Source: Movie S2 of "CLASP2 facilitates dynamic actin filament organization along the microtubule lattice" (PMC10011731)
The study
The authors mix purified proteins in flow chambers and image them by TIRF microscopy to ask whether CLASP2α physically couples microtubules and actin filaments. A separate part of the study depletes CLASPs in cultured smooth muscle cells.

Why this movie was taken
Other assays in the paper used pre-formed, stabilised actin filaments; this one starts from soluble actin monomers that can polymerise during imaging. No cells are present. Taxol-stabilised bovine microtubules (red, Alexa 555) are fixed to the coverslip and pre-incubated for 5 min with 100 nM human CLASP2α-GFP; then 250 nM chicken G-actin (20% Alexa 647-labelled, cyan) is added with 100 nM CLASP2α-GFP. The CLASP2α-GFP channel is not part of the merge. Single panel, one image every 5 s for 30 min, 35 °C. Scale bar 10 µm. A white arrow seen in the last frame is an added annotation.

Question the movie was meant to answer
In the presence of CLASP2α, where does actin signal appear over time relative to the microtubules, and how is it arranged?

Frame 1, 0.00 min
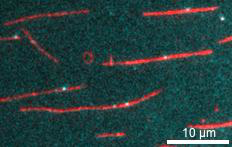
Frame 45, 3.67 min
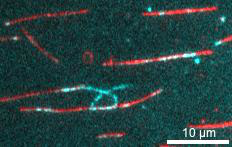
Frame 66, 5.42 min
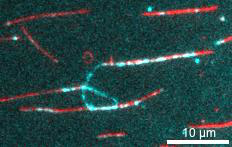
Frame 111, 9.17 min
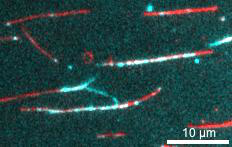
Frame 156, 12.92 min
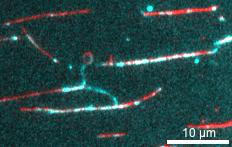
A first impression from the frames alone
Micrometre-long actin filaments arrive within about two minutes of imaging, too soon for growth from 250 nM monomer. Seen: almost no filament is visible until about 1.8 min. Several filaments of about 4-5 µm or more are then captured within roughly a minute, and about 20 µm of actin is visible by 3.67 min. Known: barbed-end growth at 250 nM should be about 0.2 µm per minute, and warmth should raise this only severalfold. Inference: filaments or oligomers were already in the added actin, or formed during an unknown delay before frame 1. If so, this 'soluble actin' assay largely reports capture of filaments rather than polymerisation on microtubules. Strong acceleration of nucleation or elongation by soluble CLASP2α-GFP is a less likely alternative.

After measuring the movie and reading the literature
Ready-made actin filaments land on microtubules early
In one movie of an experiment begun with actin added as single molecules, stretches of filament up to about 5 micrometres long drop onto microtubules within seconds in the first few minutes, while the few actin ends that can be followed grow only about 0.3 to 0.6 micrometres per minute, so these early filaments were probably assembled before the microtubules caught them.

What is missing comes first. Only one movie of this assay exists here, and nothing in it shows where the actin was assembled: there is no freshly clarified actin, no elongation control with and without CLASP2α, and no recorded mixing time. The origin of the filaments is therefore inferred.

What is seen is firm. The frames hold almost only dots until about 1.3 min. At 1.83-1.92 min a filament crosses the middle microtubule and one frame later lies along 4.8 µm of it. Of 13 candidate stretches in the first 6.25 min, 11 lit up over at least 1.5 µm within 10 s, one of them dimly; two did not. Three covered 4.4-4.8 µm. A loose segment becomes an arc of 15.7 µm visible length by 2.83 min.

The movie also holds slow growth. Four fronts, chosen by eye, advance at 0.27-0.60 µm/min, one of them running into a landing. The paper's Fig. 3B kymograph looks similar. Published rates of 1.2-1.8 µm/min at 0.4 µM actin and a critical concentration of 0.15-0.2 µM make slow growth at 250 nM expected. At the fastest measured rate 4.8 µm needs 8 min, yet imaging is said to follow addition immediately. All four fronts are on or beside microtubules, so free ends could differ.

The arc needs care. Its tip advances steadily and does not dim, which does not favour a tail settling into focus. But growth would need about 100 subunits per second at 250 nM, stopping suddenly, and visible length later falls as well as rises.

The likeliest account, about 80%, is that filaments were assembled before microtubules captured them. Preformed filaments land the same way in Movie S1 and Fig. 2C. The actin was ultracentrifuged but then stored for up to three weeks. The no-CLASP panel shows dots, not filaments; since free filaments leave the illuminated layer, this neither supports nor excludes CLASP-assisted assembly in solution.

The reader's wider claim, that the assay largely reports capture, is not shown: by a strict test only about 31 of 88 µm of covered microtubule came on synchronously. The paper says 'binding and growth' without separating the two and deferred the question of actin dynamics. Its conclusion that CLASP2α links the polymers stands. This is a caveat about one assay, and the biology behind it is ordinary.

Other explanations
1) CLASP2α strongly accelerates elongation. FOR: no elongation control; the authors deferred the question; steady, undimmed arc tip. AGAINST: needs about 100 subunits/s from 250 nM monomer and a sudden stop; fronts on CLASP-coated lattice are 0.27-0.60 µm/min (n = 4, one mixed). About 5%.
2) CLASP2α speeds nucleation or end-to-end joining of oligomers. FOR: filaments only with CLASP in Fig. 3A; dots without it. AGAINST: nucleation alone cannot shorten elongation; no joining seen; CLASP2α did not bundle preformed F-actin in Supp. Fig. S1D, which does not test joining. About 8%.
3) Long unrecorded delay as the sole cause. FOR: time in the reaction mix is not stated. AGAINST: imaging immediately followed; frames 1-16 show almost only dots. About 7%; overlaps with the main reading.
4) Several short filaments seen as one long one. Possible for the frames 49-51 landing; less so for the arc, which moves as one curve. They would still be preassembled.
5) Splice, contrast or threshold artefact: rejected.

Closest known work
PMC10011731 (source, opened) is nearest: it reports stepwise landing of preformed filaments on CLASP2α-coated microtubules. Left as new: only that in the G-actin movie, too, early actin arrives as whole stretches.
PMC4421749 (tau, opened): G-actin at 0.4 µM with profilin, 1.21 µm/min along microtubules, 1.29-1.78 free; free filaments hardly stay in TIRF at 0.2% methylcellulose. Same kind of assay; different protein; no early long landing in the passages read.
PMC12402178 (anillin, passages read): capture of deliberately preformed filaments.
PMC4375888 (passages read): barbed-end critical concentration about 150-200 nM; side-binding proteins alter end kinetics, so bound and free rates can differ.
No paper on CLASP changing actin elongation or nucleation found.

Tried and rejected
Against my reading: tip-dimming test negative; strict synchrony only 31 of 88 µm; 2 of 13 candidate landings failed and one passing case is dim; one of four growth fronts runs into a landing. Three landings sweep along the microtubule over 2-3 frames (position-time correlation 0.85, -0.74, -0.90): laying down or zippering is inferred. Reading the arc's lengthening as growth was rejected because it stops suddenly and visible length later falls as well as rises. The step at the arrow (frame 235/236) was excluded. A check produced nothing. Searches on oligomers in monomer preparations gave no match.

